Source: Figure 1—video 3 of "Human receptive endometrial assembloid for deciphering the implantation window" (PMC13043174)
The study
The authors dissociate human endometrium from women of reproductive age, embed the cells in Matrigel, and grow 3D assembloids containing epithelial, stromal and immune cells. They compare assembloids kept in expansion medium (CTRL) with others given hormones to imitate the secretory phase (SEC) or the window of implantation (WOI).

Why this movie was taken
It is part of the basic description of the cultures. It shows the CTRL condition, in expansion medium without added hormones; a companion movie shows WOI. Single panel, transmitted light with no fluorescent markers, imaged at 100x on a KEYENCE BZ-X800E time-lapse microscope over 8 days. Printed labels give the day range, from "CTRL Day1~Day2" in the first frame to "CTRL Day6~Day8" in the last. No frame interval or scale bar is given. White and orange arrows are drawn on the frames; in the paper's stills from a related movie, white arrows mark endometrial glands and yellow arrows stromal cells, so the same code probably applies here.

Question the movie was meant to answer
How do the glands and the surrounding stromal cells look and behave over 8 days of culture without hormones?

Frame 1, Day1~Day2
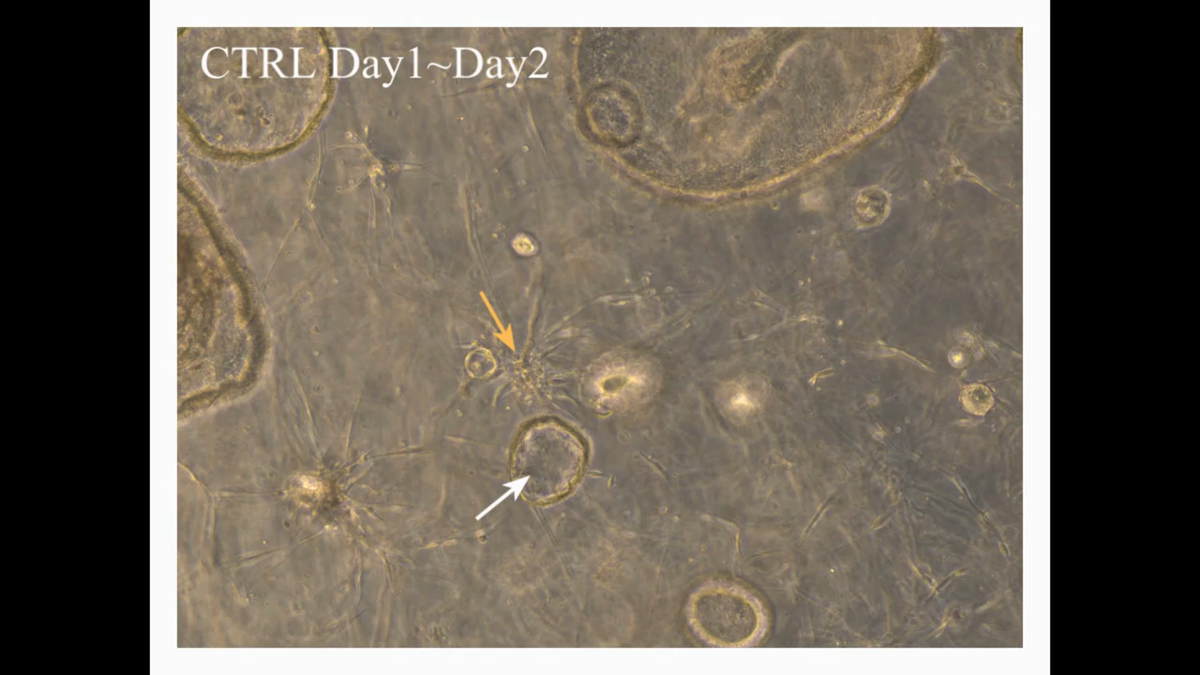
Human endometrium pairs a glandular epithelium, which secretes into its lumen, with a fibroblast-like stroma that supports and signals to it. In the body, estrogen drives both to proliferate, then progesterone makes the glands secretory and decidualizes the stroma. Here dissociated endometrial cells rebuild the two compartments in Matrigel. Expansion medium without added hormones probes what they do from growth signals and each other alone, the baseline for the WOI cultures.

The epithelium has already organised into closed glands: a continuous cell wall surrounds a clear lumen in the small gland at the white arrow, and the largest glands enclose dense material, probably shed cells and secretion. Sizes range from tiny spheres to cysts extending beyond the field, so glands probably started from fragments of different sizes or grew at different rates. Such large cysts suggest that "Day 1" counts from the start of filming rather than from seeding.

The stromal cells are spread and elongated. Some radiate from clusters, as at the orange arrow beside the small gland, while others lie singly as spindles through the matrix, which suggests they are gripping it and migrating. Hazy bodies are probably glands or clumps at other depths. Immune cells cannot be identified without markers.

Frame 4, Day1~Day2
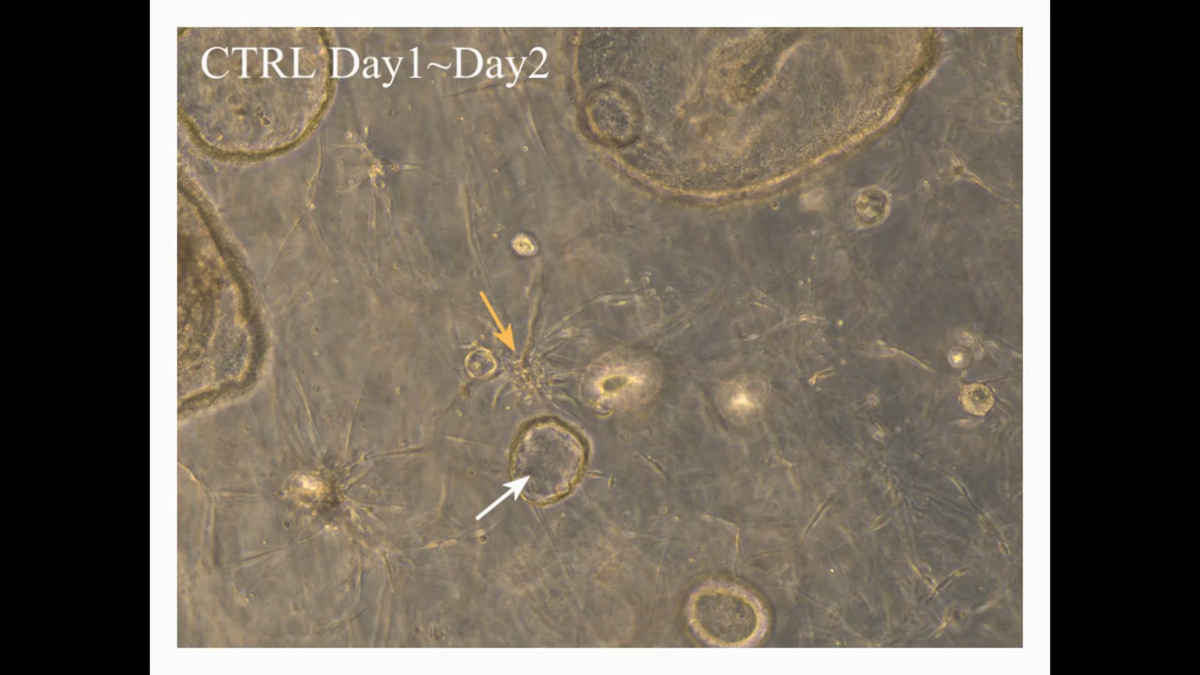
Neither compartment changed visibly over this interval. The gland at the white arrow keeps the same outline, wall and lumen, and the stromal cluster at the orange arrow keeps every process in place, as do the lone spindles in the matrix around it.

This is probably too little elapsed time to say anything about growth or movement. Fibroblast-like cells in soft matrix usually extend and retract processes within an hour or so, so a stroma with no shifted tip suggests that the interval is very short or that the opening image is being held to show the arrows. The stillness is therefore not evidence that the stroma is immobile or the glands quiescent, and the migration suggested earlier from the spindle shapes remains untested.

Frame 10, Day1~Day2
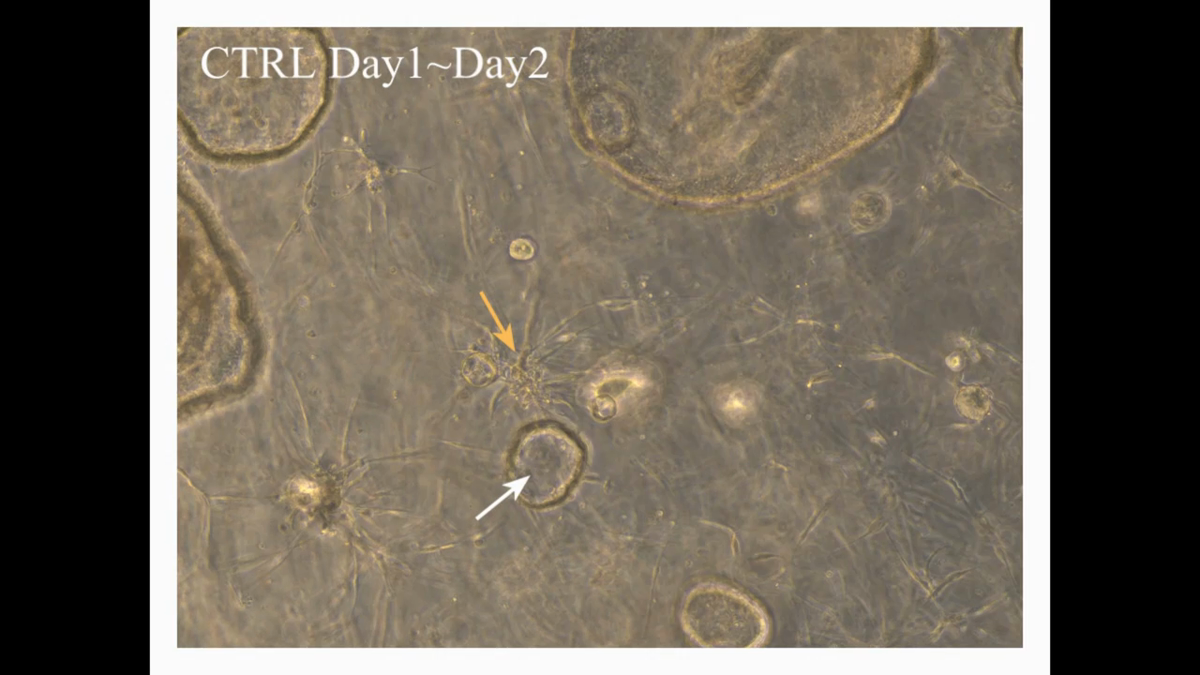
Most glands hold their size and the stromal network holds its architecture, so neither compartment has begun a clear reorganisation. Glands, clusters and lone spindles have shifted together by a similar small amount, which points to settling gel or stage drift rather than migration. Unlike the last interval, some imaging time has now passed, yet the cluster at the orange arrow keeps its main radiating processes. Its cells are probably held in place by adhesions to the matrix and to each other, although slow extension could go unnoticed.

The gland at the lower edge is the exception. Its wall spans roughly a tenth more, with its two sides moving apart relative to the stroma, and its lumen has broadened more than that. Fluid pumped inward by the epithelium would do this, though a change of focus could exaggerate it.

The gland at the white arrow keeps its closed wall and clear lumen. Beside it, the hazy gland's lumen looks wider and a small attached vesicle now shows a complete rim. Sharpness has changed across the field, so a focus shift is at least as likely as swelling there. Lasting enlargement would support swelling.

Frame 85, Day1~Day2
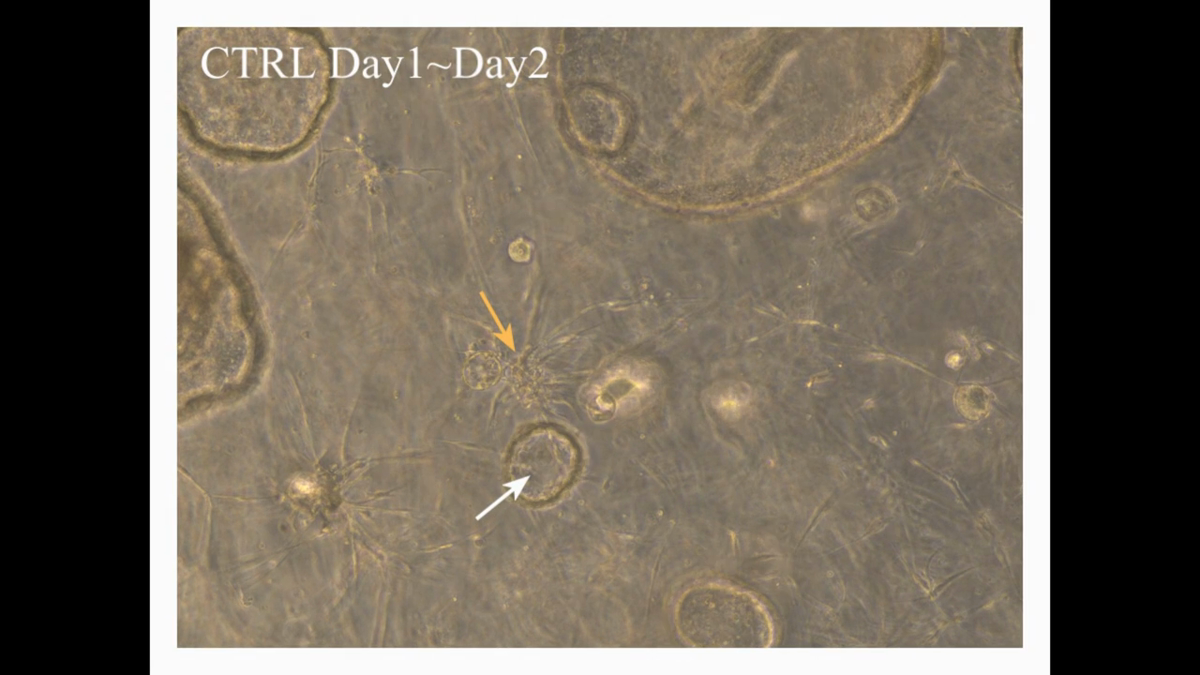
The largest glands have begun to swell slowly, probably by inward fluid transport, added wall cells or both. The big cyst now spans a few percent more, with its two sides displaced in opposite directions, and the gland at the lower edge widens by roughly a sixth. Drift alone would shift both sides the same way. The bright body beside the cyst's lower wall is pushed outward as the wall advances, while the stromal clusters barely move, so the swelling cyst is probably deforming the matrix just outside it and not merely changing focus. The gland at the white arrow keeps its diameter and clear lumen, so swelling is not uniform.

The small gland overlapping the big cyst gradually acquires a distinct rim and a more elongated outline. It may be reshaping or moving into focus; whether it lies inside the cyst or above it cannot be told. Beside the stromal cluster, the hazy gland shows no lasting lumen enlargement, which weakens the earlier swelling suggestion there.

The stromal clusters keep their centres and main processes. Some spindles look fainter or differently exposed, but no cell makes a traceable journey, so the stroma still looks anchored rather than dispersing.

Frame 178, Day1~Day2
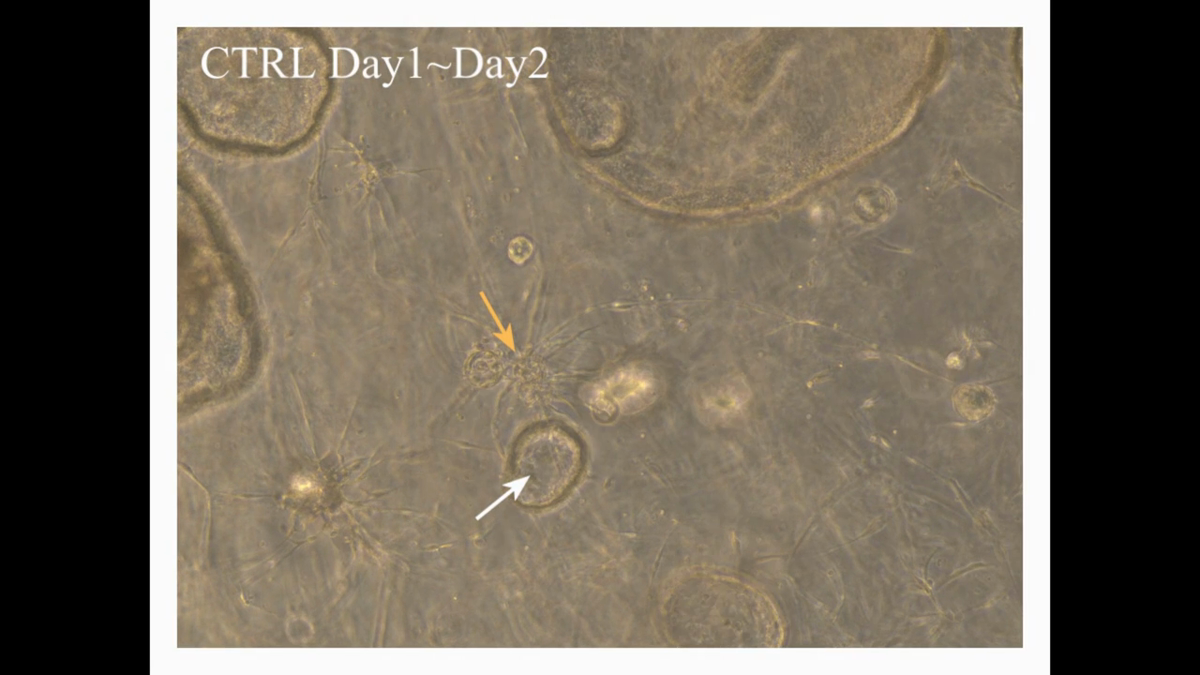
The larger glands keep swelling, which strengthens the earlier suggestion. The gland at the lower edge is now roughly a fifth wider, with both sides pushed outward, and the big cyst's left wall has also advanced. Human endometrial epithelial cells carry out CFTR-mediated chloride transport (PMC9469783), and osmotic water would follow chloride secreted into a closed lumen; cell division may add wall as it stretches. The softer rims mean focus has also changed, so part of the apparent widening may be optical. The gland at the white arrow barely enlarges, so growth still differs between glands.

Between the stromal clusters and the small gland at the far side, the spindles keep the places they held before. Some segments of the chain leading to that gland, which I will call the chain-end gland, are a little clearer or fainter, as expected from focus, but none can be seen to have grown until it met its neighbour. Stromal cells aligned end to end along the matrix suggest that fibres or tension guide them, although the alignment was already there. The cluster centres stay put, so the stroma appears anchored.

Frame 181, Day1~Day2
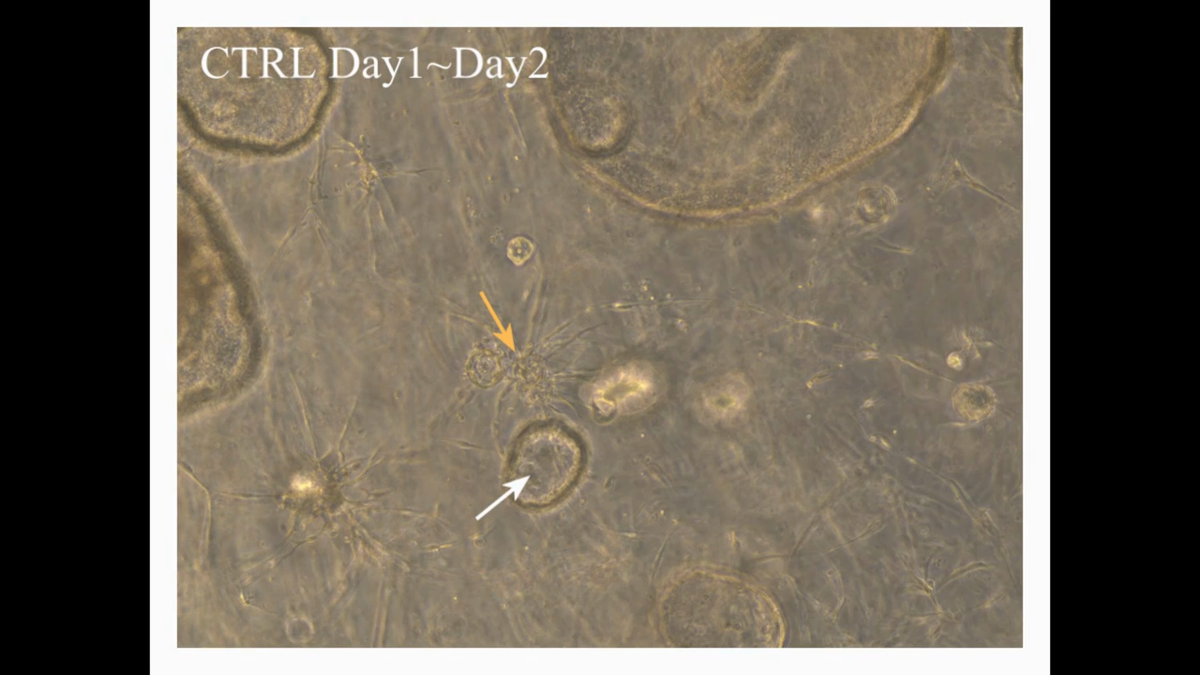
The glands show no measurable change, because this step is too short for growth this slow to register. The gland at the lower edge holds its width, the big cyst's wall barely moves, and the gland at the white arrow keeps its diameter and clear lumen. If fluid secretion drives the swelling, a stall over so brief an interval would look the same as steady growth. The rims of several small glands sharpen or blur without changing size, which points to focus.

The stromal cells also stay anchored, with the clusters keeping their centres and main radiating processes. The chain toward the small gland on the far side persists, with fainter stretches and gaps between its segments, so its cells line up along a shared path without any sign that they have joined.

Beside the orange arrow, a granular body looks rounder and more distinct from the stromal cells. It already had a complete rim when filming began, so it is probably a small epithelial sphere returning to focus rather than one newly compacting.

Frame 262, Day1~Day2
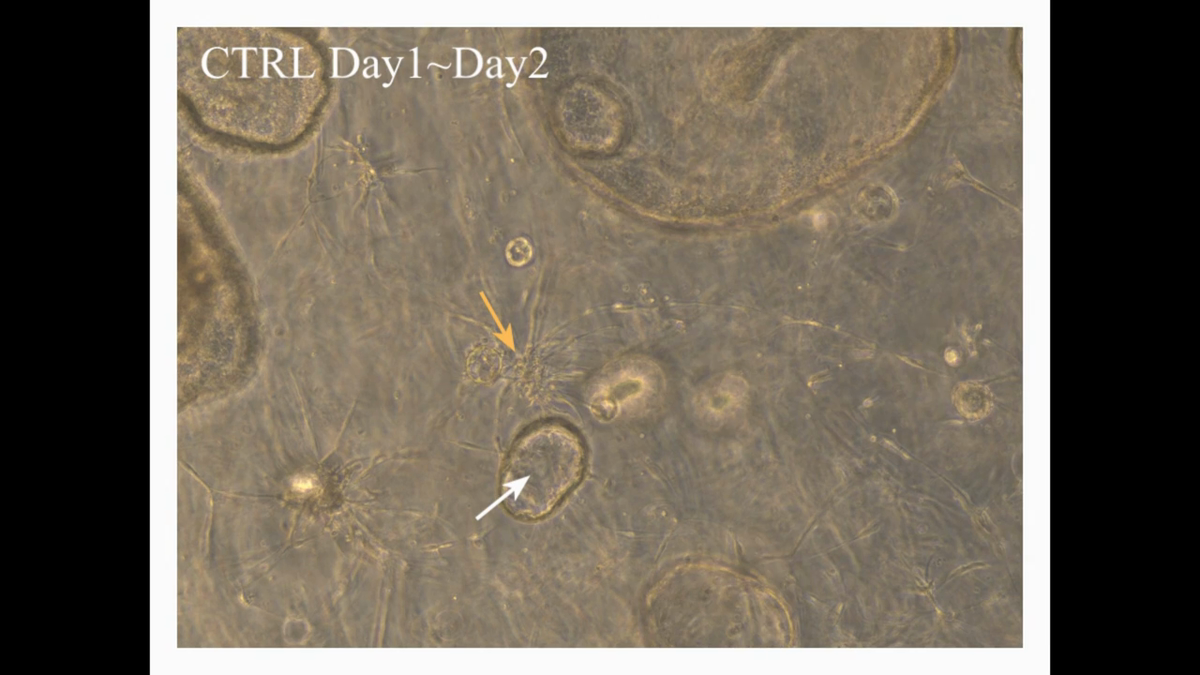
Gland swelling continues, and the gland at the white arrow has now joined in. Its outline lengthens gradually, by roughly a sixth along its long axis and less across it, turning a near-circle into an oval with a clear lumen. The gland at the lower edge widens by about a fifth, and the big cyst's lower wall advances while its right side also moves outward. Stromal cluster centres hardly move, so drift cannot explain this, though focus may exaggerate it. Fluid secretion with wall growth still fits. The white-arrow gland's uneven expansion suggests its wall or the surrounding matrix yields more in one direction.

The small gland overlapping the big cyst also broadens and shows a clearer lumen, favouring real growth alongside better focus. The two glands at the left margin do not expand; their visible edges retreat slightly, so swelling remains gland-specific.

The stroma stays anchored, with its clusters and main processes in place. Nothing shows stromal cells pulling on the elongating gland, though they could constrain it through the matrix.

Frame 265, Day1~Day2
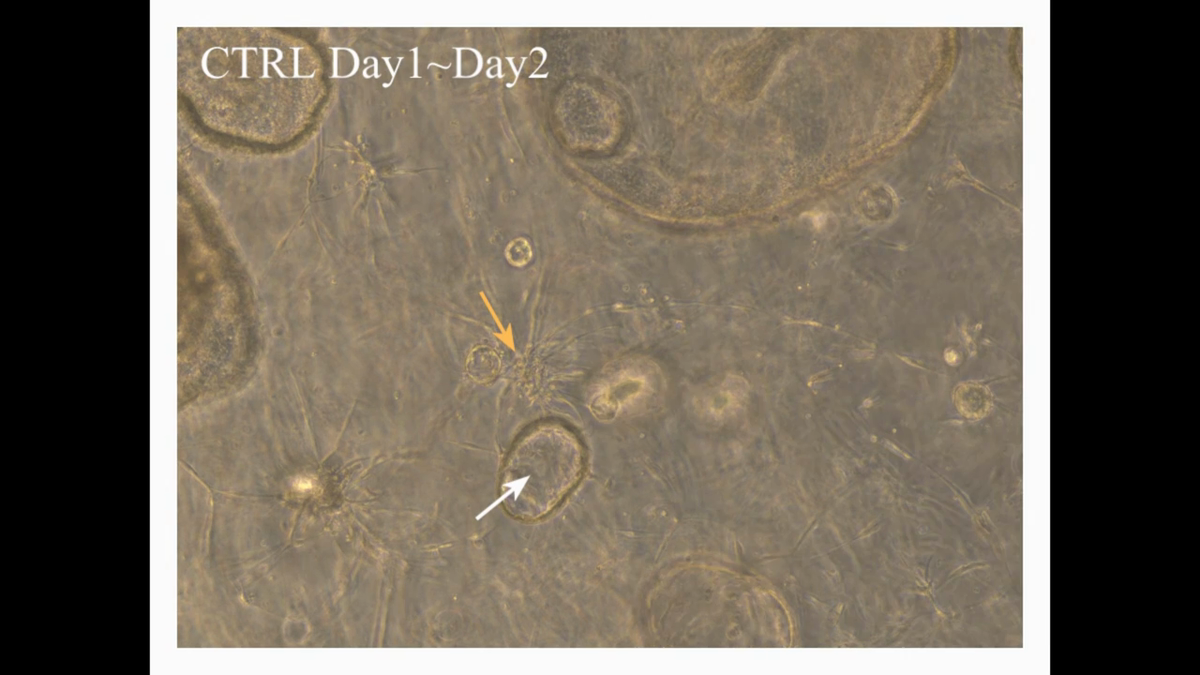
Neither compartment changed measurably, as expected when the step is too brief for slow swelling to show; it does not mean that growth stopped. The gland at the white arrow keeps the oval outline and clear lumen it had just acquired. Its elongation built up gradually and persists while sharpness varies, so it looks more like a real change in shape than a passing focus effect. The big cyst and the gland at the lower edge also hold their outlines.

The small body beside the orange arrow shows a clear rim around a paler centre. This favours a small epithelial sphere with a lumen over a stromal clump, although sharper focus could reveal the same structure without any change in the cells.

The stromal cells keep their positions: the spindles of the chain, the long cell below it and the branched cell near the lower edge all stay put, with no traceable migration.

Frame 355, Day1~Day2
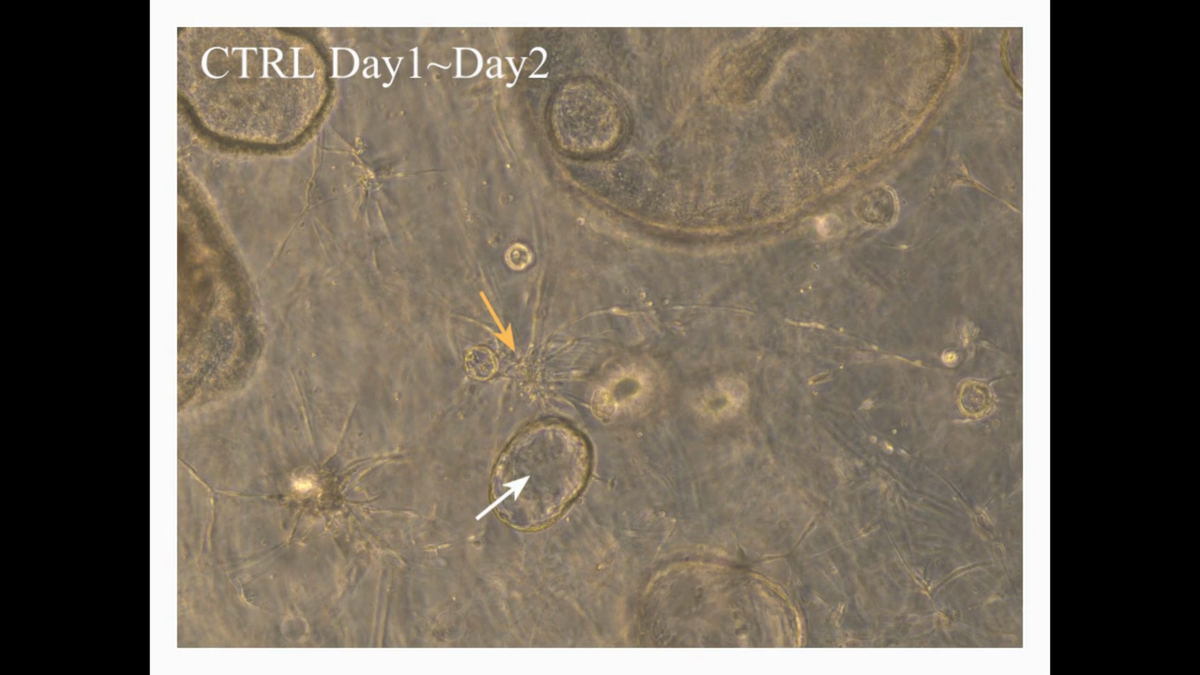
The glands keep swelling, and the gland at the white arrow now enlarges most across its short axis, by about a sixth, with a smaller gain in length. It becomes a broader oval, so the matrix did not lastingly confine its sides, as I suggested earlier. Its clear lumen persists inside a rim that looks thinner, as expected if fluid stretches the epithelium, though sharper focus could also thin it. The gland at the lower edge widens by about a tenth.

The big cyst's lower wall advances gradually, while the small sphere above the orange arrow and the bright body beside the wall both shift away from it. The expanding cyst is probably displacing them through the deforming matrix. The stromal clusters hardly move, which argues against whole-field drift; adhesions may hold them, or distance may spare them.

The two hazy glands' darkened centres are more likely a focus effect than new lumens.

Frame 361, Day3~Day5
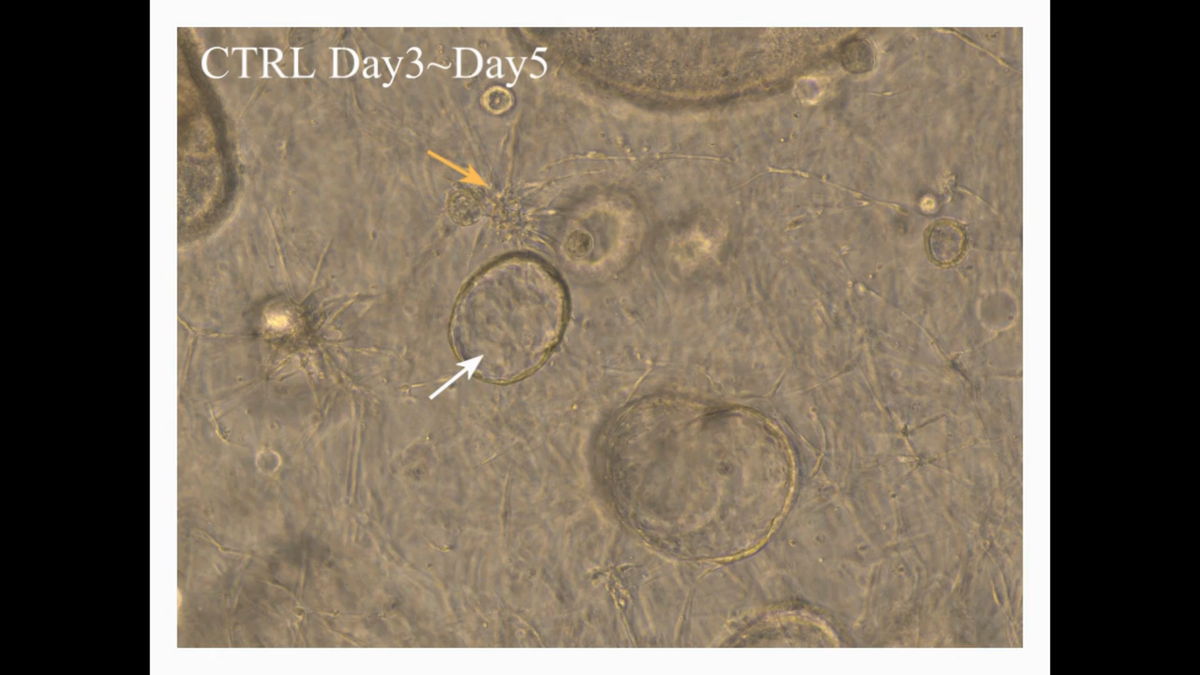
Gland swelling continued across the unrecorded gap into Day 3~Day 5. The view has been re-centred, so I judge positions against the stromal clusters. The white-arrow gland is wider by roughly a fifth across its short axis and rounder, with its lumen still clear, as expected if luminal pressure evens out wall tension. The small gland at the chain's far end has enlarged too and now shows a clearer lumen. The formerly cropped lower gland is entirely in view and looks wider; an indentation in its upper wall could be a fold or an overlapping lobe. The left-margin gland's edge barely advances, so growth remains gland-specific.

The big cyst's lower wall moves outward and the bright body beside it is carried along by nearly as much, supporting local displacement of the matrix. The sphere above the orange arrow, farther from the wall, shifts only slightly in the same direction, as expected if the displacement fades with distance.

The stromal clusters and chain keep their arrangement over this longer interval, strengthening the case for anchorage. More spindles appear between the glands, but focus and lighting changed, so proliferation is unproven.

